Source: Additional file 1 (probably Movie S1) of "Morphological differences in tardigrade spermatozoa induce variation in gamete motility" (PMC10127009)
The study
The authors put a female and a male tardigrade together in a droplet of mineral water in a thin gap between two cover slips, film mating with a high-speed camera, and analyse how the ejaculated spermatozoa swim. They use two species, Paramacrobiotus sp. (TYO strain; longer spermatozoa) and Macrobiotus shonaicus (shorter spermatozoa). From earlier work, males of both release spermatozoa into the water; each spermatozoon has a tail, a mid-piece, a coiled nucleus and an acrosome.

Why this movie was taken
It is one of the raw recordings of ejaculated spermatozoa. Single panel, greyscale, inverted phase microscope, 20x objective, red stroboscopic LED light; no stain or fluorescent marker. The methods give recording at 150 frames per second; playback speed is not stated, and about half of the file's frames are repeats. No clock or scale bar is visible in the frames supplied. The file has no caption, so the species is unsure: Paramacrobiotus sp. is likely from the order in the text. Nothing in the frames labels which animal is female or male.

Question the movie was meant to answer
Can individual ejaculated spermatozoa be seen in the water around the pair, and if so, how do they move?

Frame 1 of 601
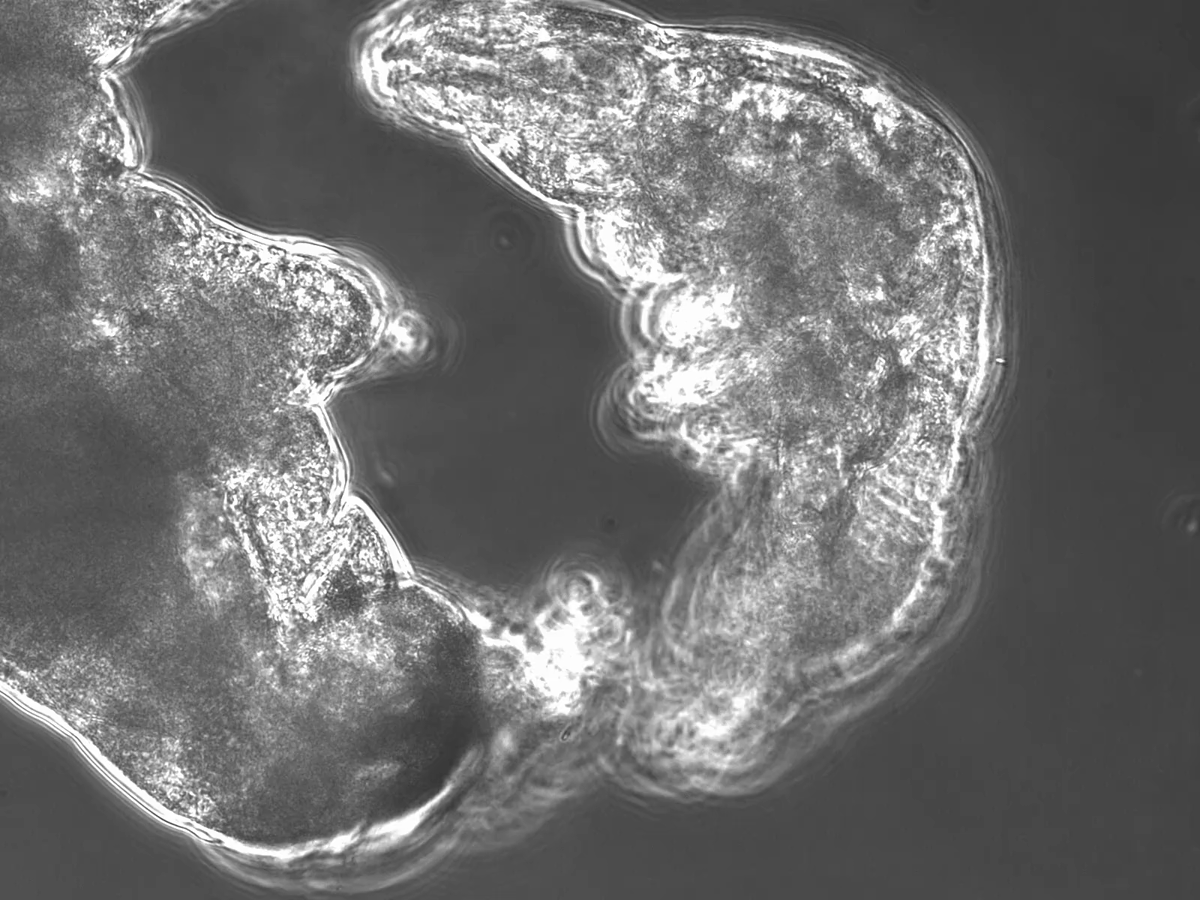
The system is a mating pair of tardigrades and the water between them, which sperm must cross. Each animal has a flexible cuticle around a fluid-filled body cavity, stubby clawed legs and internal organs whose dense contents scatter light in this unlabelled phase image. In these species the male sheds spermatozoa into the water, and they must then reach the female's reproductive tract; in related tardigrades that route is through the cloaca, sometimes with sperm stored inside the female (PMC9201749). Each cell carries a coiled nucleus and acrosome for delivery, with a mid-piece and a tail that should drive swimming. The recording asks whether single ejaculated cells can be resolved and how they move.

Now the two animals lie close together. One is strongly bent, so its body arches around a pocket of open water and one end lies against the larger, granular body of its partner. This posture would suit a male bringing his cloaca near the female, but sex and body ends are not labelled, so that is a guess. Bright, out-of-focus tissue at the contact is probably legs or folded cuticle. Just behind it lies one compact, elongated body that could be a sperm head, but no tail shows. The enclosed water holds only a few faint specks, so ejaculation cannot yet be confirmed from this frame.

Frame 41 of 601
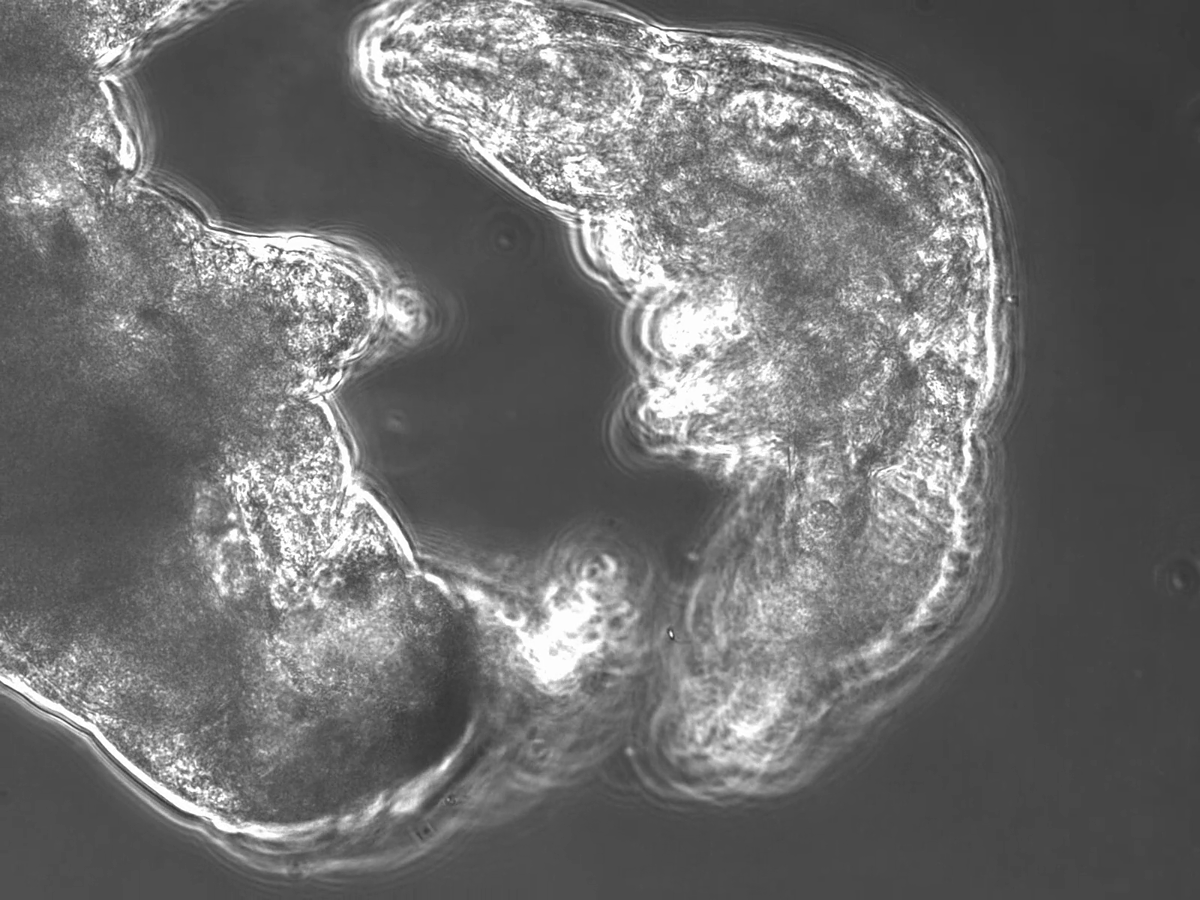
At least one spermatozoon is already free in the water, so sperm have been released before or during this contact. A compact body that first lay over the bent animal's near end shifts into the gap between the animals, turning repeatedly. By the end a thin filament trails from it toward the bent animal, which fits a dense coiled-nucleus head with a tail. Two similar bodies beside and below the bright tissue also change orientation as they move. Turning on this scale suggests motile cells rather than fixed granules, so these are probably sperm too, although no tail shows on them and no beat can be followed.

The pair is still held close, but the bent animal's near end has moved slightly away from the bright tissue on its partner, and a narrow channel of water now separates them. The larger animal's internal organs also shift a little. Both changes are gradual and fit slow contraction of body-wall muscles acting on the fluid-filled cavity; tardigrades have dorsal, lateral and ventral muscle groups that also serve the legs (PMC6836549). Which animal released the sperm is not shown.

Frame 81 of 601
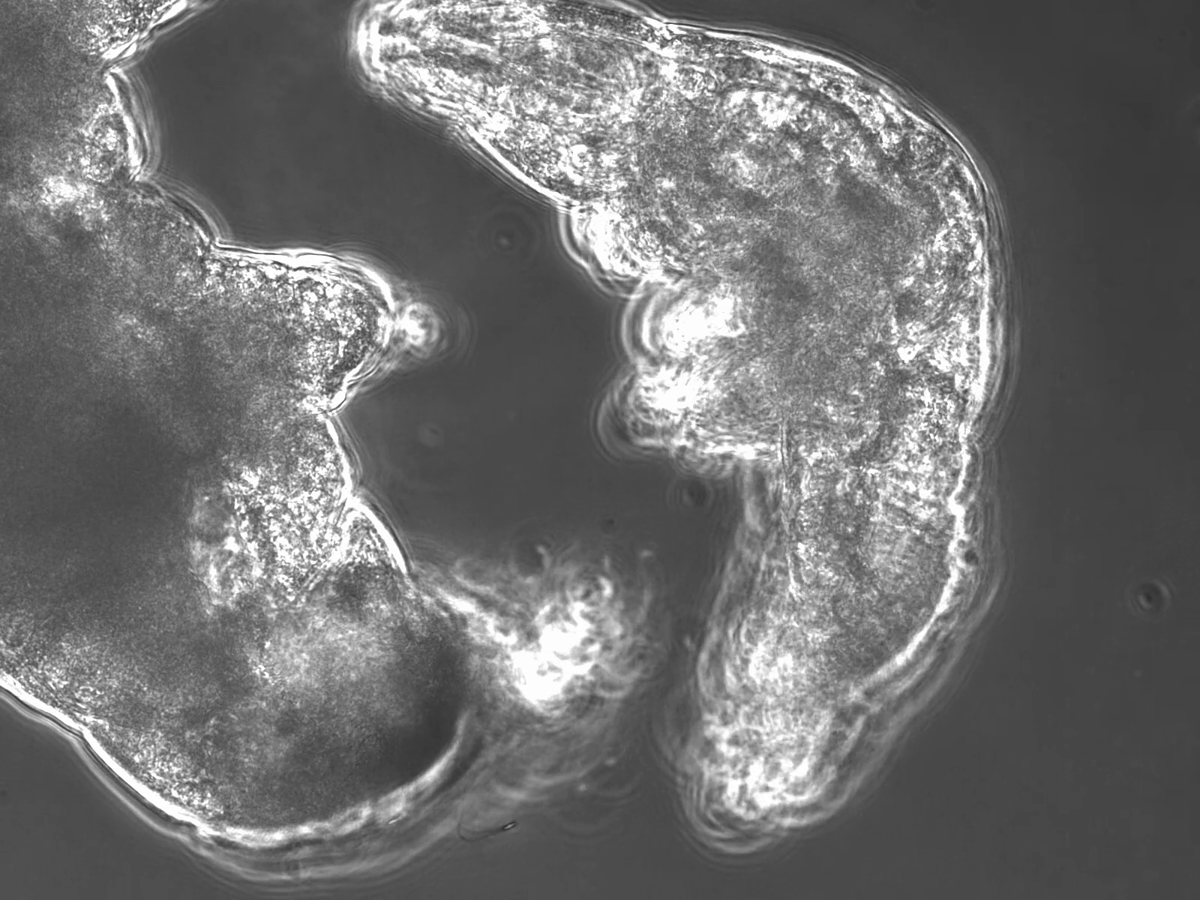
A second spermatozoon now shows its tail, so more than one sperm is free in the water. Beside the lower edge of the larger animal, a compact bright body trails a thin, curved filament longer than its head. Before the tail shows, this body turns repeatedly while travelling only a short distance. Tail beating in place, perhaps held near the cuticle, would explain that better than drift, although no full beat can be followed. The tailed cell in the channel meanwhile blurs into rings, probably by moving in depth. Sperm are therefore the likeliest identity of the other compact bodies too.

Meanwhile the bent animal draws its near end steadily away and straightens it, widening the channel, probably by contracting muscles on its outer side. The bright mass left beside the partner frays at its rim into curved strands and specks. My earlier reading of it as legs or cuticle may therefore be incomplete, as it could include a clump of sperm.

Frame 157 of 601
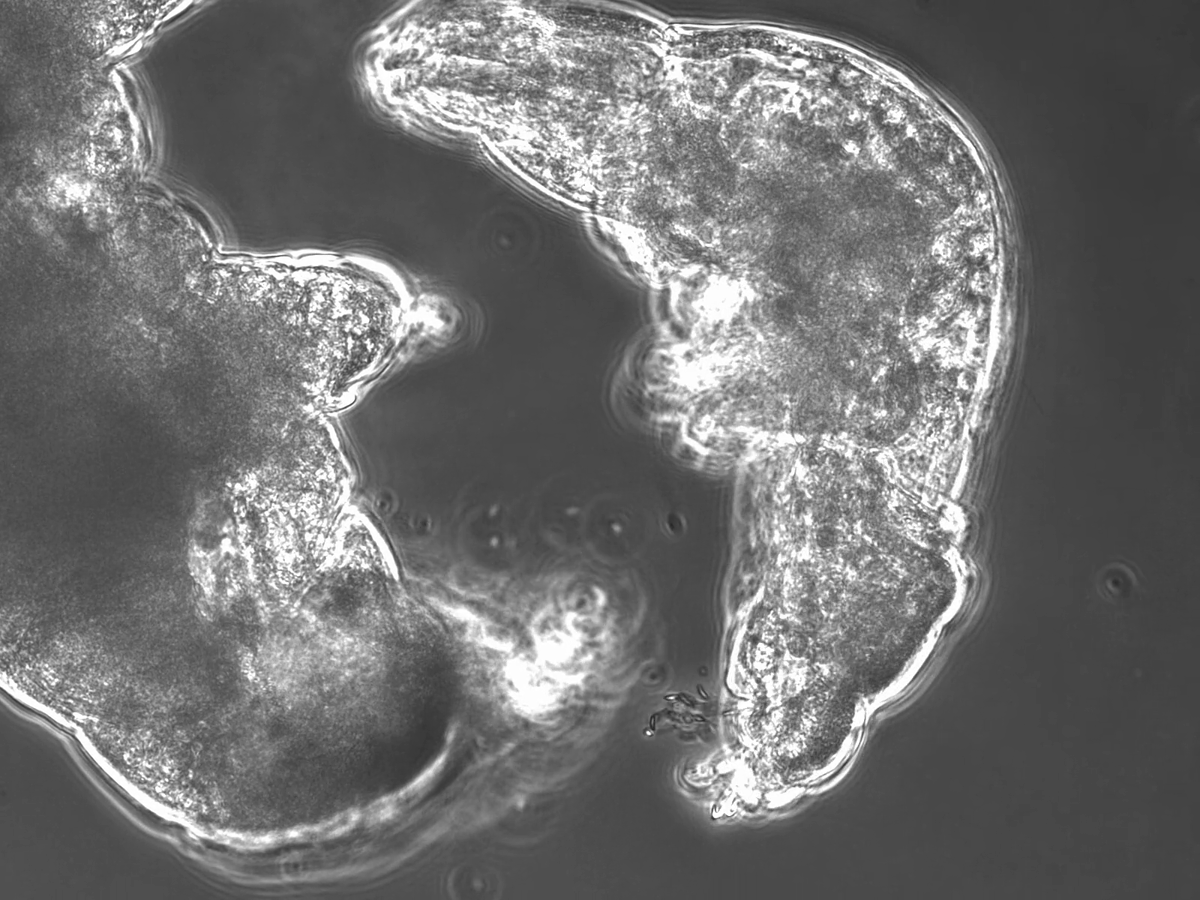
The bent animal now appears to be releasing sperm, which makes it the likely male. A tight group of roughly ten compact, elongated bodies emerges on the inner side of its rear tip, absent at first and then growing late in the interval. They resemble the tailed cell's head, and they lie just ahead of what look like the hind legs, where tardigrades have the cloaca. Before this, the outer body wall creases and the rear end narrows. Muscle contraction there, raising body-cavity pressure or squeezing the duct, could help expel them, though the opening itself is unseen. The tip also comes into sharper focus, so part of the group may have been uncovered rather than freshly shed.

Around the clump beside the partner, more bodies spread into the water, at different depths, probably sperm from an earlier release. The tailed cell seems to leave the partner's edge and drop out of focus, so active swimming and drift cannot be separated.

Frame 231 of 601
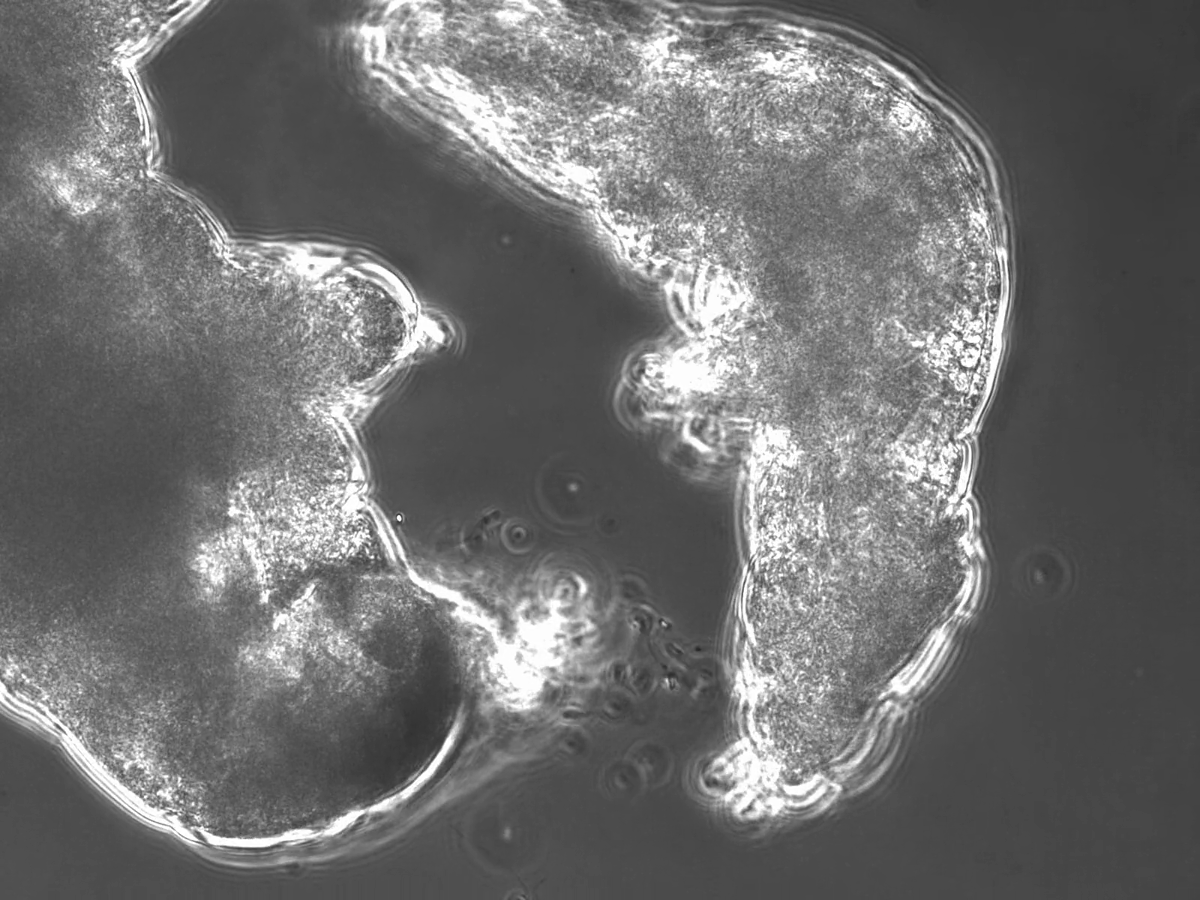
The ejaculated mass is breaking up into separate, tailed spermatozoa, strengthening the case that the bent animal is the male. The tight group becomes a fan of roughly fifteen cells, many with their heads outward and thin tails trailing back toward a small notch in his body wall. That convergence points to release through an opening there, probably the cloaca, and makes my alternative that the group was merely uncovered less likely.

His rear end hardly moves while they spread, so body movement does not explain the scatter. The cells diverge at different angles and their tails take changing curves, which suggests beating, though an expelled jet could supply some of the early push. Some reach the clump beside the partner, others veer toward his hind legs or out of the focal plane, and several stay near the notch. No common heading toward the partner is evident. A late focus shift blurs the cells and alters the animals' internal texture, so neither reflects a physiological change.

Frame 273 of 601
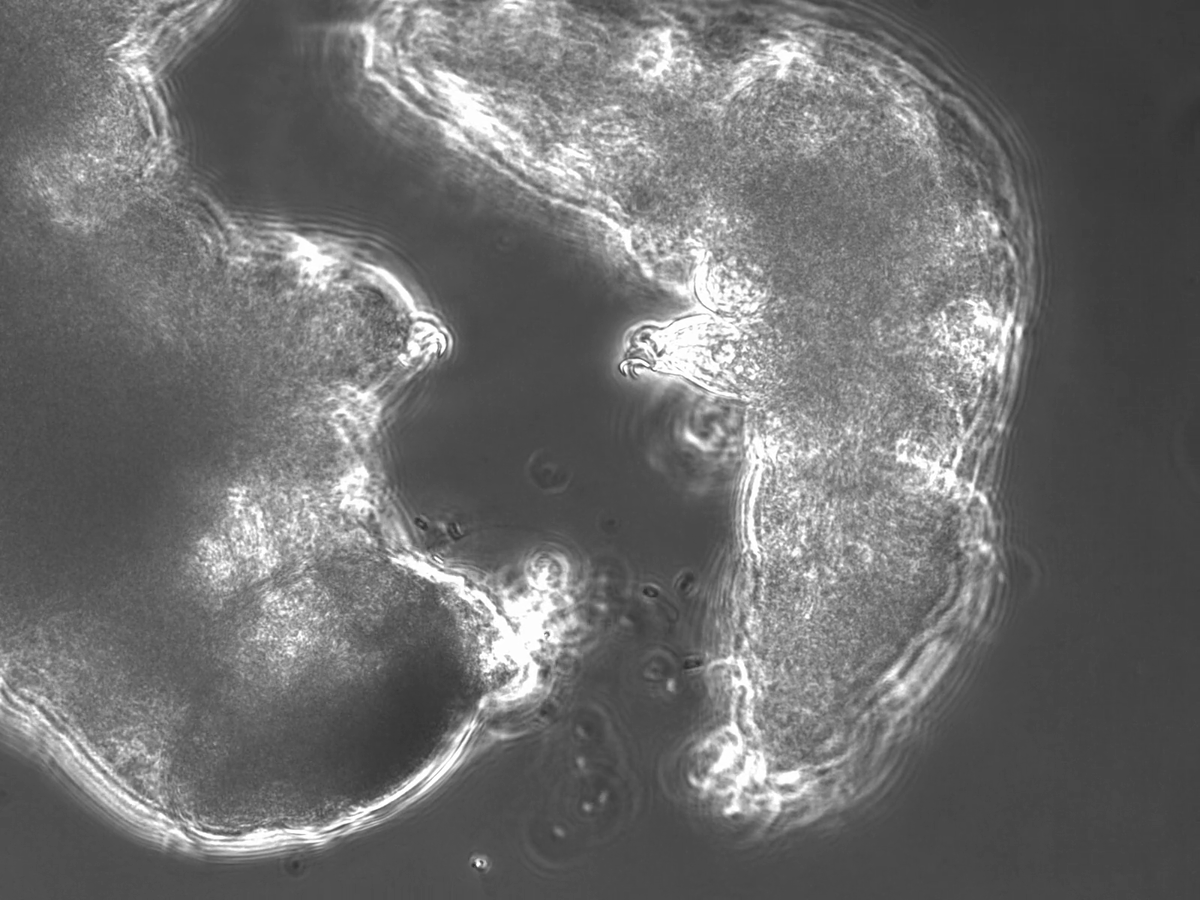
Sperm are dispersing from the male into the water, and a few now lie against the partner's flank. Beside her bright protrusion, two or three cells shift toward the body wall and then linger there, turning and changing their spacing. For a time their heads point at her and thin tails trail back into the channel. That fits tail-driven swimming until the cuticle blocks them; it does not show attraction, because other cells near the male keep changing orientation without a shared heading. The compact fan has loosened, and many cells are blurred at other depths. The focus shift makes a true fall in number impossible to judge.

The same shift resolves claws on both animals' legs and shows the partner's outline continuing into the bright mass. I earlier suggested this mass might include a sperm clump; it is probably mostly a leg or cuticle fold with sperm around it. Both bodies barely move, so the sperm's local turns are probably their own. No entry into the partner is visible.

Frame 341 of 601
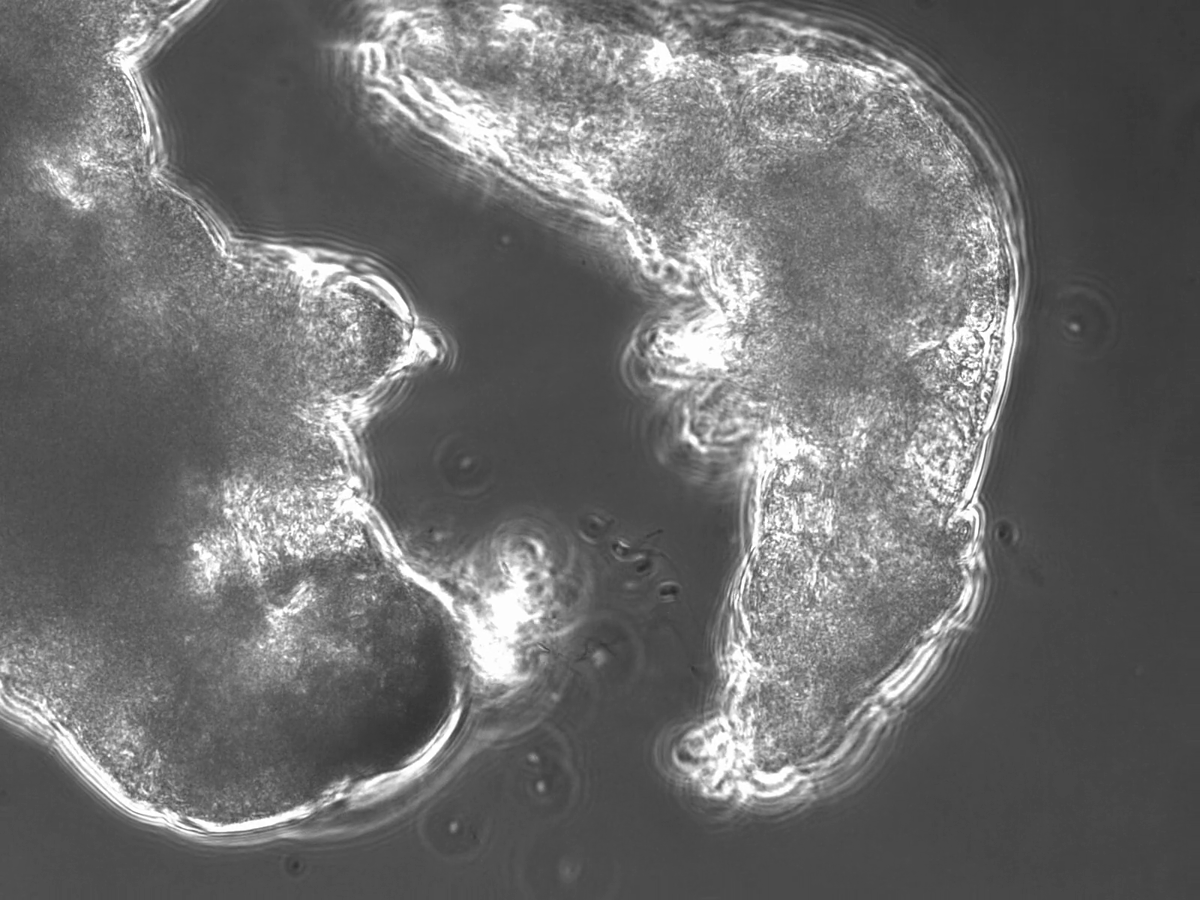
Sperm now reach the partner's bright leg under their own power. Midway through, three cells meet at its rim on the male's side; two heads line up facing her, with tails trailing back toward the male and changing curve together. They hold there to the end, the heads showing only intermittently against the bright tissue. Pushing by beating tails against an obstacle would explain this, though single beats cannot be followed.

Elsewhere the cells move independently. The heads beside the partner's flank are replaced by thin filaments and then lost, by departure or by moving in depth. One tailed cell works along the male's own inner wall, turning several times before only its tail is seen, so sperm linger at his cuticle as well as hers. Three blurred bodies in open water move slowly but rearrange, two staying close while the third leaves. Unequal movement favors self-propulsion over a shared current. Three or four cells stay loosely grouped in midchannel, pointing different ways.

Neither guidance nor entry is shown, and no new release is visible. The late change in both animals' texture is mostly refocusing; their posture is nearly constant.

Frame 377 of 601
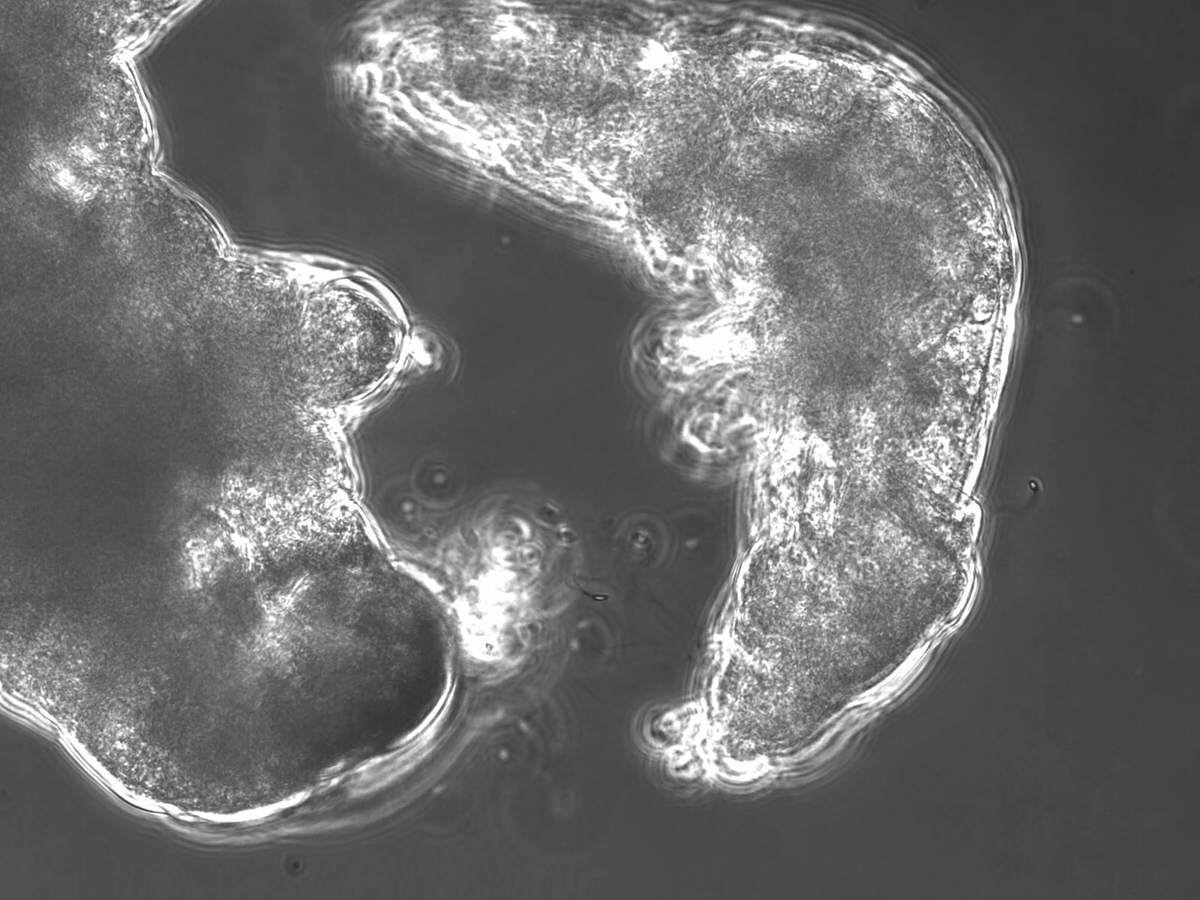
A spermatozoon now shows how tail and head work together. Just off the partner's bright leg, one cell's tail straightens and bows again about four times as its head works toward her, trailing the tail toward the male. This repeated bending, seen while the head shifts, is the clearest sign so far that the tail beats and drives the cell, although the images are too widely spaced to give a beat rate. Near the end the cell reverses within a few images: the head then points back toward the male with the tail on the partner's side, and it begins to move off. The cell stays in view almost throughout, so it probably is the same one, turned by its bending tail and perhaps by touching the leg.

A second tailed cell beside it also changes curve while holding a different heading. Two others lie along the leg's outer rim. On the male's far flank, a body first blurred beside his cuticle moves a short way off and sharpens into a tailed spermatozoon, facing open water. Sperm thus head away from the partner too, weakening any case for strong guidance here. The male's rear drifts slightly toward her, without visible new release.

